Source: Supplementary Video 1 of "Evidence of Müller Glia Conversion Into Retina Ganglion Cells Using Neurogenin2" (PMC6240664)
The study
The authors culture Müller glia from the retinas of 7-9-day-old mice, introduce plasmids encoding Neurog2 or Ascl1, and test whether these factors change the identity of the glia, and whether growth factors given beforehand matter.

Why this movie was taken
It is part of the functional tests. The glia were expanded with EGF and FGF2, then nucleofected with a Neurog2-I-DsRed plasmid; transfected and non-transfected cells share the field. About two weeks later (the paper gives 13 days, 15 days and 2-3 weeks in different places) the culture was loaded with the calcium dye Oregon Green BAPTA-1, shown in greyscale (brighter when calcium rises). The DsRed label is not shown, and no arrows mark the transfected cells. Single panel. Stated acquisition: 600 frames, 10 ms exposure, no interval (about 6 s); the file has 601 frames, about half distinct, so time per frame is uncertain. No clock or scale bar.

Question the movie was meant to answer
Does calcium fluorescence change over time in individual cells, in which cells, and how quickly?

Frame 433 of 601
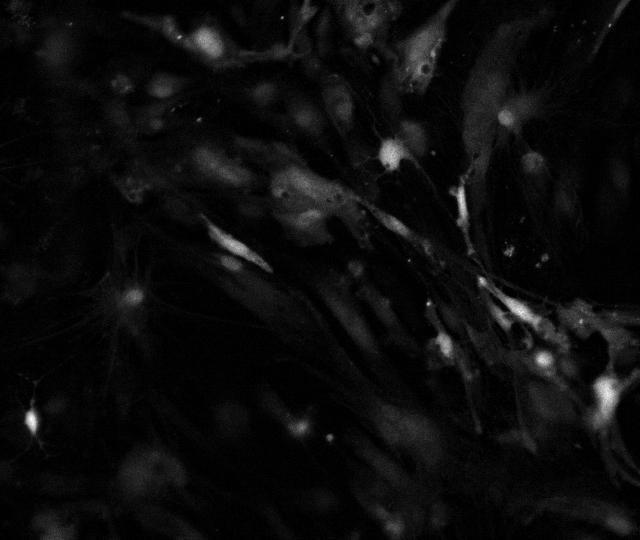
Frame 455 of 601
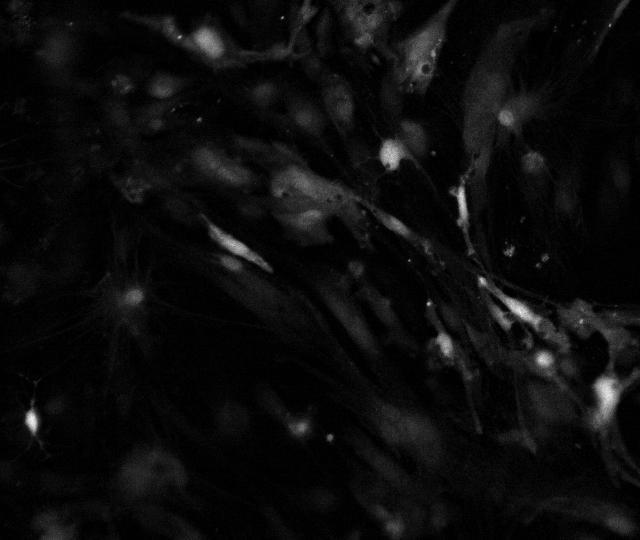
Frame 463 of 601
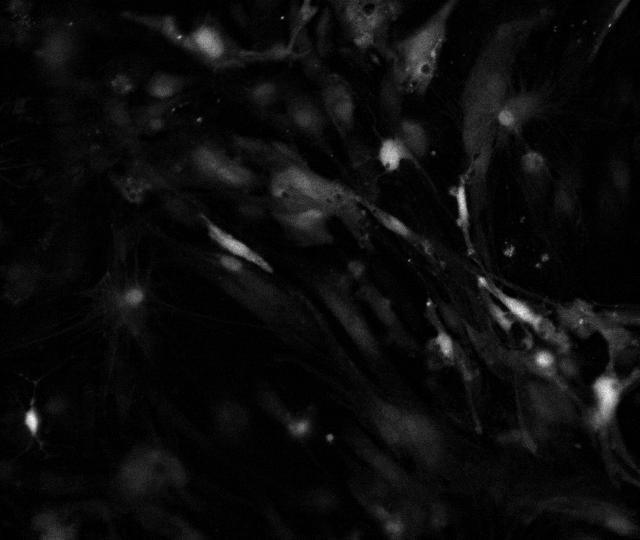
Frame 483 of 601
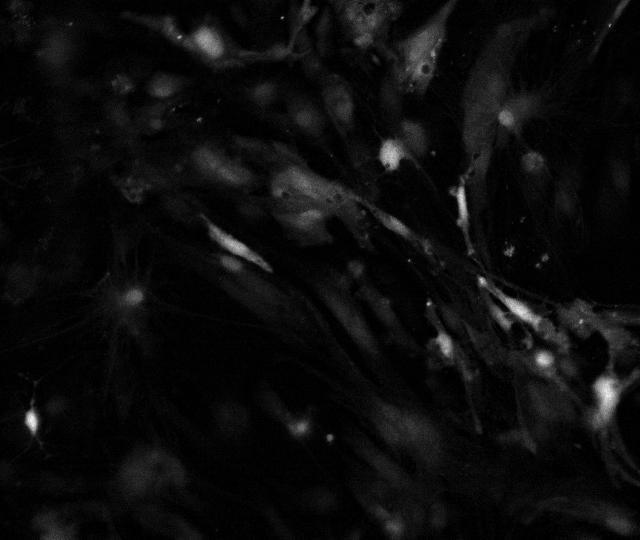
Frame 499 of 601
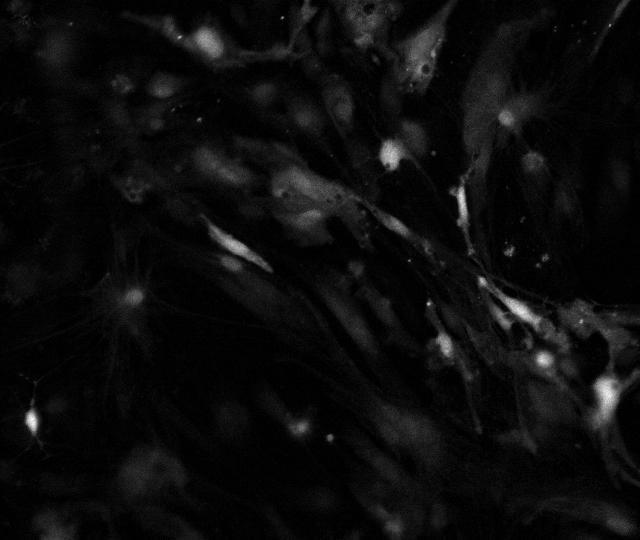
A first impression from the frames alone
One cell alone fires two abrupt whole-cell calcium events after a long silence. The frames show soma and several processes brightening together just before frame 433 and again just before 533. Each jump takes at most two file frames, after more than 400 frames without a step. No other soma in the field steps. A synchronous rise in soma and branches fits calcium channels opened by a regenerative voltage event, which is not expected of ordinary Müller glia. The pattern of long silence and then two events could be slow pacemaking, rare input or a light-evoked response late in the recording. The DsRed label is not shown, so a link to Neurog2 is inference.

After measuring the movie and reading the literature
Converted glial cell fires two abrupt calcium signals
One cell of 81 checked in the dish, which the paper's own figure marks as carrying Neurog2, lights up abruptly twice through its cell body and branches as a firing neuron would, and the authors already plot exactly these two events.

What is missing comes first: no voltage recording, blocker, light test, control-plasmid movie or lineage tracing of this cell was available, so the mechanism is inferred.

The observation is real. One round soma and its thin processes brighten together at frames 433 and 533, mostly within one sampled frame. Of 81 soma-like spots tested, only this one steps, and it does so twice. The jumps are 13.9 and 11.2 grey levels against noise of 0.53, or about 15-17% of resting fluorescence. Background and the pale neighbour are flat; saturation, repeated frames and movement do not explain it. Two other spots change slowly.

The second movie holds a similar cell, stepping at frames 95 and 345. My spot census missed that dim cell, so the count of 81 is not exhaustive.

The source paper answers the first reader's main question. Figure 4A,B marks this cell as DsRed-positive, with processes that match those brightening here. The legend points to it, Figure 4E plots the two steps, and the text attributes such events to voltage-gated calcium channels, in 12 of 20 cells for this condition. So this is the movie's stated result. It is not true of every transfected cell: 2 of the 4 arrowed DsRed-positive cells across the movies step, and 2 are flat. The light idea has no support, since first events fall at about 10.3 and 7 s in the two recordings. Pacemaking and synaptic input cannot be told apart.

Two details go beyond the text. The movie appears to be the second half of the plotted 12 s: at 10 ms per file frame plus 6 s, the steps fall at 10.33 and 11.33 s, and Video 2's at 6.95 and 9.45 s, as plotted. The green-arrow glial cell, peaking near 7.1 s, agrees. The silence was thus about 10 s, and distinct frames are about 20 ms apart. Second, the soma creeps up before each step, but clearly so in only 1 of 4 events, and not in the processes. That is a weak lead.

Nearest outside work: Neurog2-converted cortical astroglia show spontaneous, CNQX-sensitive Oregon Green transients; Müller-derived neurons made with other factors can fire spikes. The finding is genuine, but already reported and interpreted.

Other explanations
1. Surviving or contaminating retinal neuron: the first reader's 'DsRed-negative' refuter fails, since the cell is DsRed+; a contaminant that took up plasmid is not excluded by the movie. The authors report no spontaneous neurogenesis, and Figure 2E gives no DsRed+/TUBB3+ cells with control plasmid (n.d.). About 12%. 2. Store-release glial event: against, one-sample onset with synchronous processes, versus slow changes over tens to hundreds of frames in other cells; not tested with drugs. About 6%. 3. Imaging artefact: against, confined to one cell's shape; background flat, soma stable. About 2%. Triggers, not exclusive of the above: 4. Light: untested; first events fall at about 10.3 s and 7 s in the two plotted recordings, so no shared latency. Low. 5. Network drive: the second arrowed DsRed+ cell in each movie is flat, so no shared burst between these pairs; other input is possible.

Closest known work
Nearest: PMC6240664 (opened; source paper): same cell, same two events, same voltage-gated reading. Left as new: only the weak pre-step ramp and the movie's timing. PMC2872647 (opened, passages read): Neurog2-converted cortical astroglia, same dye, spontaneous transients in 63.8% of 47 DsRed+ cells; differs in cortical origin and in synchronous events abolished by CNQX. PMC9683702 (opened, passages read): Müller-derived neurons made with Ascl1, Pou4f2 and Islet1; some fire sodium or likely calcium spikes to injected current; different factors and method. PMC10724232 (opened, passages read): human Müller glia with ASCL1; inward currents and some full action potentials; no spontaneous calcium events in the passages read.

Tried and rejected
Other stepping somata: none in an 81-spot census or in a pixel-wise search, whose other hits were small patches, one on this cell's own process. The census misses dim cells, as in Video 2. Repeated frames, saturation, global flicker and soma shift do not explain the steps. Ramp as codec smearing: not seen in Video 2, so not a general file effect. Light latency: not shared between recordings. A search for subthreshold calcium ramps gave nothing on reprogrammed glia in the titles and openings.

